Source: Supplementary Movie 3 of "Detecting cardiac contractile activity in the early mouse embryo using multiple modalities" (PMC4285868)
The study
The authors develop ways to image the forming heart of cultured mouse embryos, using brightfield time-lapse, confocal imaging of a calcium dye, image processing and atomic force microscopy.

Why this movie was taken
It is part of the calcium imaging work. A live wild-type embryo (C57Bl/6 x CD1) at E8.0, linear heart tube stage, had the overlying endoderm and pericardial sac removed and was loaded for 15 min with Rhod-2, a dye that brightens when calcium rises (it can also report mitochondrial calcium). Single panel: brightfield in grey, with the Rhod-2 signal overlaid in a spectrum colour scale (bluer is dimmer, redder is brighter). According to the methods, one reference Rhod-2 frame was subtracted from every frame, so colour shows change from that frame rather than total dye. Single confocal section, 20x objective, 37°C, about 97 ms per frame; the printed clock runs from 0 to 9900 ms. Scale bar 100 µm. No structures are labelled; the black corners are outside the image.

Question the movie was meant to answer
Does calcium in the heart tube change over time at this stage, and if so, where and in what pattern?

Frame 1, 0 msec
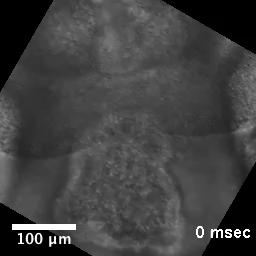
The embryonic heart at the linear tube stage is a thin sleeve of young cardiomyocytes around an endocardial lining, with cardiac jelly between them. It receives blood caudally through paired inflow limbs and ejects it cranially through the outflow tract. In other mouse embryos at this stage, calcium transients depend on entry through L-type channels; the sodium-calcium exchanger is needed for them only in the earlier crescent, and blocking store release does not stop them until after looping (PMC5059139). Calcium binding to troponin C then drives contraction, while gap junctions pass the excitation from cell to cell, usually from the inflow end. Rhod-2 will test whether calcium changes here, and whether it rises in isolated cells, across the whole tissue at once or as a travelling wave.

At clock 0 the tissue shows no calcium rise above the reference: brightfield reveals the anatomy, but no Rhod-2 overlay appears anywhere. The myocardium is therefore probably between transients, in its resting phase, although this could also be the reference frame itself; subtraction hides resting calcium, so blank does not mean calcium-free. The smooth band crossing the embryo and the rounded, granular, rimmed tissue next to it are both candidates for heart or adjoining tissue. Brightfield alone cannot settle which is myocardium, but rhythmic calcium activity would.

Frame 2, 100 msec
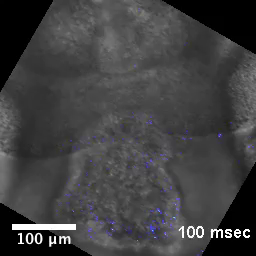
The heart still shows no coordinated calcium transient. Rhod-2 now appears only as sparse, mostly dim specks a few micrometres across, smaller than a whole cardiomyocyte. They are densest at the far end and along the rim of the rounded granular tissue, and nearly absent from most of the smooth band. A conducted beat should raise calcium throughout whole cells and their gap-junction-coupled neighbours; here neither whole cells nor a continuous patch of wall brighten, and no front can be followed.

The specks are probably mostly detector noise left after subtraction. Such noise is strongest where dye is abundant, so their distribution may show which tissue took up Rhod-2 rather than which is active. Small local or mitochondrial calcium changes, or the first trace of a rise, remain possible; specks that persist and merge would support a rise. The complete blankness at clock 0 now looks more like the reference frame subtracted from itself than evidence of rest.

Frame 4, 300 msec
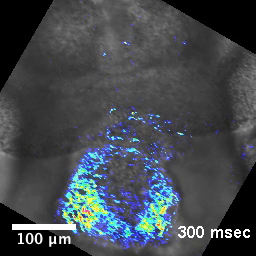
The rounded granular tissue fires a calcium transient across many cells at once, which identifies it as active myocardium; the smooth band stays silent. By 200 msec Rhod-2 brightens in both flanks of its far end and the strip joining them. By 300 msec those regions are brighter still, and the rise has extended roughly 60 µm up both flanks toward the band. Both sides joining within about 100 msec suggests electrically coupled cardiomyocytes, with depolarisation probably opening L-type channels.

The order fits a wave travelling from the far end, although weaker or less dye-loaded cells crossing threshold later would look similar. The paired lobes with a midline cleft beyond the band look like head folds, so the far end is probably caudal, nearer the inflow. In other mouse embryos calcium transients take up a caudal-to-rostral course as the tube forms (PMC5059139). The dim centre may be lumen, jelly and endocardium enclosed by myocardium in this section. Streaks near the band could partly be contraction shifting stained tissue against the reference.

I earlier favoured noise for the 100 msec specks; those clustered at the far end may instead have been the first trace of this rise.

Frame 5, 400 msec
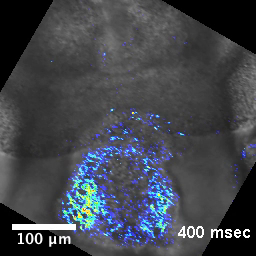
The myocardium has passed the peak of its calcium transient and begun to recover, so the rise peaked near 300 msec at this frame rate. Rhod-2 has dimmed most in the strip joining the flanks at the far end, by about half, and by about a third in the flank nearest the clock; the opposite flank has thinned but keeps a bright core. Calcium channels are probably inactivating while the sodium-calcium exchanger extrudes calcium; SERCA may return some to internal stores, though stores are not needed for transients at this stage in other embryos (PMC5059139).

The arch of wall toward the smooth band stays dim but fairly steady, and looks slightly more continuous. Recovery thus runs roughly in the order of the rise: the far-end strip first, then the flanks, with the arch still near its peak. That fits a wave from the far end. The flank with the bright core started from the highest level, so it can look persistent while falling by about a quarter; uneven dye loading, slower clearance or contraction through the optical section could also contribute. Several bright spots near the band hold their positions, favouring displaced stained tissue over conducted calcium there. The band remains silent.

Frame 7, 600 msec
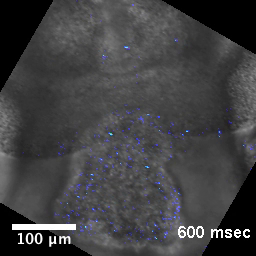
The myocardium completes its recovery, with cardiomyocytes on both flanks lowering calcium to near the reference level. In the flank farther from the clock the fall is steepest between 400 and 500 msec, when its bright core collapses to dim fragments; by 600 msec only scattered specks remain. The transient therefore lasted roughly 300 to 400 msec from its first clear rise. The slower flank also recovers, so its calcium was not stuck high. Relative to its own peak the arch clears last, keeping about 30 to 40 percent at 500 msec against about 13 percent in the far-end strip, so recovery sweeps the same way as the rise.

Extrusion by the exchanger probably does much of the clearance, with some SERCA reuptake, though this movie cannot apportion them. So quick a return favours a mainly cytosolic signal over lasting mitochondrial accumulation. It also suggests the reference captured resting myocardium.

The streaks near the band weaken along with the transient, as expected if relaxation returns displaced tissue to its reference position, although falling local calcium would do the same. The specks left after recovery lie fairly evenly round the wall, as noise would, whereas those at 100 msec lay mostly in the far half; a first trace of the rise therefore remains possible for them.

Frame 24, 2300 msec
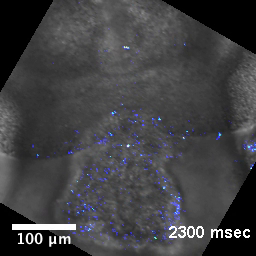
The heart tube is beating: its myocardium has fired three more calcium transients, peaking near 900, 1400 and 2000 msec, and returned to rest after each. With the first peak at 300 this makes a cycle of about 0.57 s, or roughly 105 beats per minute. The tissue outline supports real contraction, because both side walls move inward by about 1 µm with each beat, shortly after calcium peaks.

Every transient follows the first in order. In the last, the cells are quiet at 1700 to 1800 msec; by 1900 the far-end strip and both flanks rise together, and by 2000 the rise has spread roughly 50 µm further up the flanks and closed the arch. The strip then dims while the arch persists, and by 2300 nearly all cells have recovered. In the beat before, the far-end strip and lower flanks are already lit at 1300 while the arch is empty.

The repeated order strengthens the case for conduction from the far end, probably from a pacemaker region nearer the inflow. The flank farther from the clock is brightest each time and still visible when the other flank has dimmed, so this is a stable local property, perhaps more dye, more muscle in the section or slower calcium removal. Streaks near the band reappear before the arch fills, favouring displacement by contraction.

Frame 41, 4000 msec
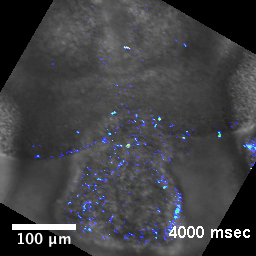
The myocardium has fired and cleared three more calcium transients in the same order, peaking near 2600, 3100 and 3700 msec, so the rhythm of about 105 beats per minute and its spatial pattern are stable. In the third, Rhod-2 fills the far-end strip and both flanks by 3600 while the arch is almost empty. By 3700 the arch has filled, by 3800 the strip and clock-side flank are fading, and by 3900 the slower flank has collapsed too. The far-end strip also lights ahead of everything else at 2400. A repeatable lag to the arch supports coupled cells conducting from the far end.

The spacing barely varies from beat to beat, which suggests that one pacemaker region sets the rate, although frames 100 msec apart would hide small irregularities.

Several spots near the band, the band's edge and the clock-side rim stay lit at rest, more than at 2300. This weakens contraction as their sole cause; slow tissue drift from the reference is likelier, and the brightfield outline has indeed begun to shift, by about 1 to 2 µm.

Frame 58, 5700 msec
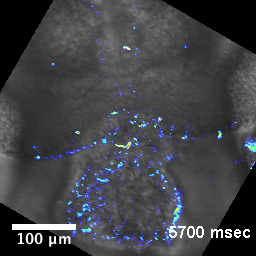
The heart keeps its rhythm: the myocardium fires and clears three more transients, peaking near 4300, 4800 and 5400 msec, in the established order and with no sign of weakening or lost coupling. The beat and the frame interval do not match, so successive beats catch the rise at different stages. At 4100 msec only the far-end strip and the bases of the flanks are lit; at 4700 and 5300 the rise is part-way up the flanks; by 4800 and 5400 the arch has filled.

Taken together, the beats so far put the arch about 75 to 95 msec behind the far-end strip, with the delay growing steadily up both flanks. That is what a conducted wave would give, and it corresponds to an apparent speed of roughly 1.5 mm/s along the wall, plausible for sparsely coupled young myocardium. Tissue movement and the single optical section make the value approximate. The flank farther from the clock is again brightest, and all but scattered signal has cleared by 5700.

The band's edge and the hooked streak beside it are stronger at rest than at 4000 msec, yet fade as myocardial calcium rises. That argues against calcium there and for slow drift plus beat-linked movement, rather than contraction alone as I first favoured.

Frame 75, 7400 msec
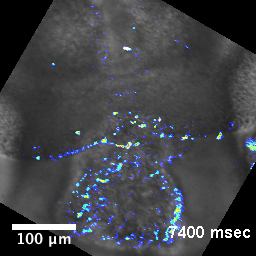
The heart keeps beating with the same spacing and pattern, its transients peaking near 6000, 6500 and 7100 msec, so pacemaking and coupling are holding, with no sign of fatigue or calcium overload. In the last of them the cardiomyocytes of the far-end strip and both flanks raise calcium together at 7000 msec, the arch fills over 7100 to 7200, and the slower flank, still bright at 7200, has collapsed by 7300.

Resting signal has grown since 5700 msec along the band's edge, the clock-side rim and fixed spots in the slower flank. Failing calcium removal should raise whole cells more diffusely, so slow drift is likelier; the brightfield outlines of both the heart wall and the tissue beyond the band now lie about 2 to 4 µm from where they started.

Some arch fragments lit at 6900 vanish at 7000, just as the flanks rise, then return. They are therefore probably stained tissue moved by contraction, so part of the arch's "persistence" is movement. The arch's delay is harder to explain that way, because it belongs to a delay that grows smoothly along both flanks, but movement limits how precise a speed can be.

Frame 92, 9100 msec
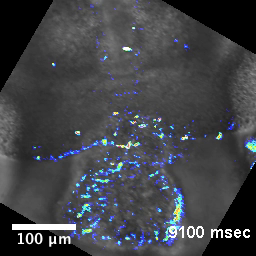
The heart is still pacing steadily: three more transients peak near 7600, 8200 and 8800 msec, and the cardiomyocytes fire and recover in the same spatial order after nearly nine seconds, so neither calcium handling nor coupling is visibly failing. In the last beat the far-end strip and both flanks rise together by 8700 msec while the arch carries little beyond its resting spots. The arch fills by 8800, and the slower flank stays bright through 8900 before collapsing by 9000. Calcium stays above half its peak for roughly 240 to 270 msec of each 0.57 s beat, leaving a short rest in which the exchanger, perhaps helped by SERCA, finishes clearance.

Faint signal also enters the dim centre at 8800 to 8900, then goes, as it has more weakly with earlier beats, slightly after the flanks. I earlier called this lumen and lining; it may instead include obliquely cut, weakly loaded myocardium, or scattered light from the wall.

Resting signal along the clock-side rim is stronger than at 7400, more likely from continued drift than calcium overload, since beats still clear elsewhere.

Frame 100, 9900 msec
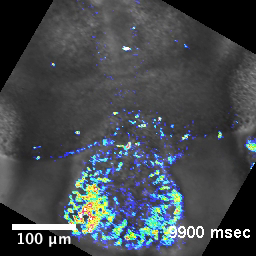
The myocardium completes one calcium transient and reaches the peak of the next. Its far-end strip lights first at 9200 msec, the flanks are strongly lit at 9300, the arch fills by 9400, most signal has fallen by 9600, and the tissue is near rest by 9700. At 9800 the far-end strip and the adjoining parts of both flanks light while the arch is nearly empty; by 9900 the rise has climbed the flanks and filled much of the arch. The matching stages at 9300 and 9900 agree with the 0.57 s cycle, about 106 beats per minute, that the heart has kept since the start.

The dim centre brightens diffusely with both beats, as weakly loaded myocardium or light scattered from the wall would.

Calcium therefore changes rhythmically across coupled heart muscle, starting at the far end each time, probably by conduction from a pacemaker. The unlabelled anatomy leaves the inflow end unproven, although the likely head folds lie at the opposite side. Single beats are sampled too coarsely to show a continuous wavefront; only many beats taken together show the delay growing from strip to arch.

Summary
The linear heart tube is a rhythmic, coupled muscle. Its cardiomyocytes raise calcium in rapid sequence, clear it and rest before the next beat. From other work at this stage, entry through L-type channels is required for the transients, while blocking store release does not stop them until after looping (PMC5059139). The exchanger, with SERCA, probably removes calcium, and gap junctions carry excitation between cells. The movie shows the calcium but not these molecules.

The first transient is clear by 200 msec, peaks near 300 and has nearly cleared by 600. Eighteen transients peak by 9900 msec with no missed beat, at a mean spacing of 0.57 s, or 106 beats per minute. The far-end strip rises first, the flanks within a few tens of milliseconds, and the arch roughly 100 msec later; recovery follows the same order. Both side walls move inward by about 1 µm shortly after each calcium peak, so the tube is contracting. Cells still fire strongly at the end. Signal that persists between beats grows along the clock-side rim, the band's edge and at fixed spots, because the tissue drifts about 3 µm from the subtracted reference, probably not because calcium removal fails.

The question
Yes: calcium in the heart tube changes rhythmically. The movie answers "whether" and "where" clearly, and "in what pattern" fairly well. Activity is confined to the rounded granular myocardium, while the smooth band shows no beat-locked rise across its cells. Rest and activity are clear at 300 against 600 msec and at 9700 against 9900.

Recruitment from the far end toward the arch recurs at 1900 to 2000, 3600 to 3700 and 9800 to 9900 msec. In a single beat one frame spans most of that lag, but successive beats are caught at different stages, and together they show a delay that grows steadily up both flanks, at about 1 to 2 mm/s. This favours conduction. The likely head folds beyond the band make the far end probably caudal, matching the caudal-to-rostral course reported in other embryos (PMC5059139), but the unlabelled anatomy leaves the inflow end and exact origin unproven, and tissue movement contributes some signal.

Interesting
First, the flank farther from the clock is repeatedly brighter and holds calcium above half its peak slightly longer, about 270 against 240 msec. This could mean left-right or regional differences in calcium removal, but equally more dye or thicker muscle in the section. I am sure of the brightness difference and unsure of its cause. A ratiometric indicator in several oriented embryos, with contraction blocked, would separate these.

Second, calcium stays raised for roughly half of each cycle, so cells get little rest. Slow clearance may limit the maximum rate in young myocardium. Confidence is moderate, because Rhod-2 kinetics and movement could lengthen the signal. Faster imaging during pacing, with SERCA or the exchanger inhibited separately, would test it.

Third, the beat is regular and starts in the same region each time, suggesting one dominant pacemaker already leads. Confidence is moderate for the region and low for its identity. Line-scan or voltage imaging, local ablation and Hcn4 labelling would test whether this region drives the rest.

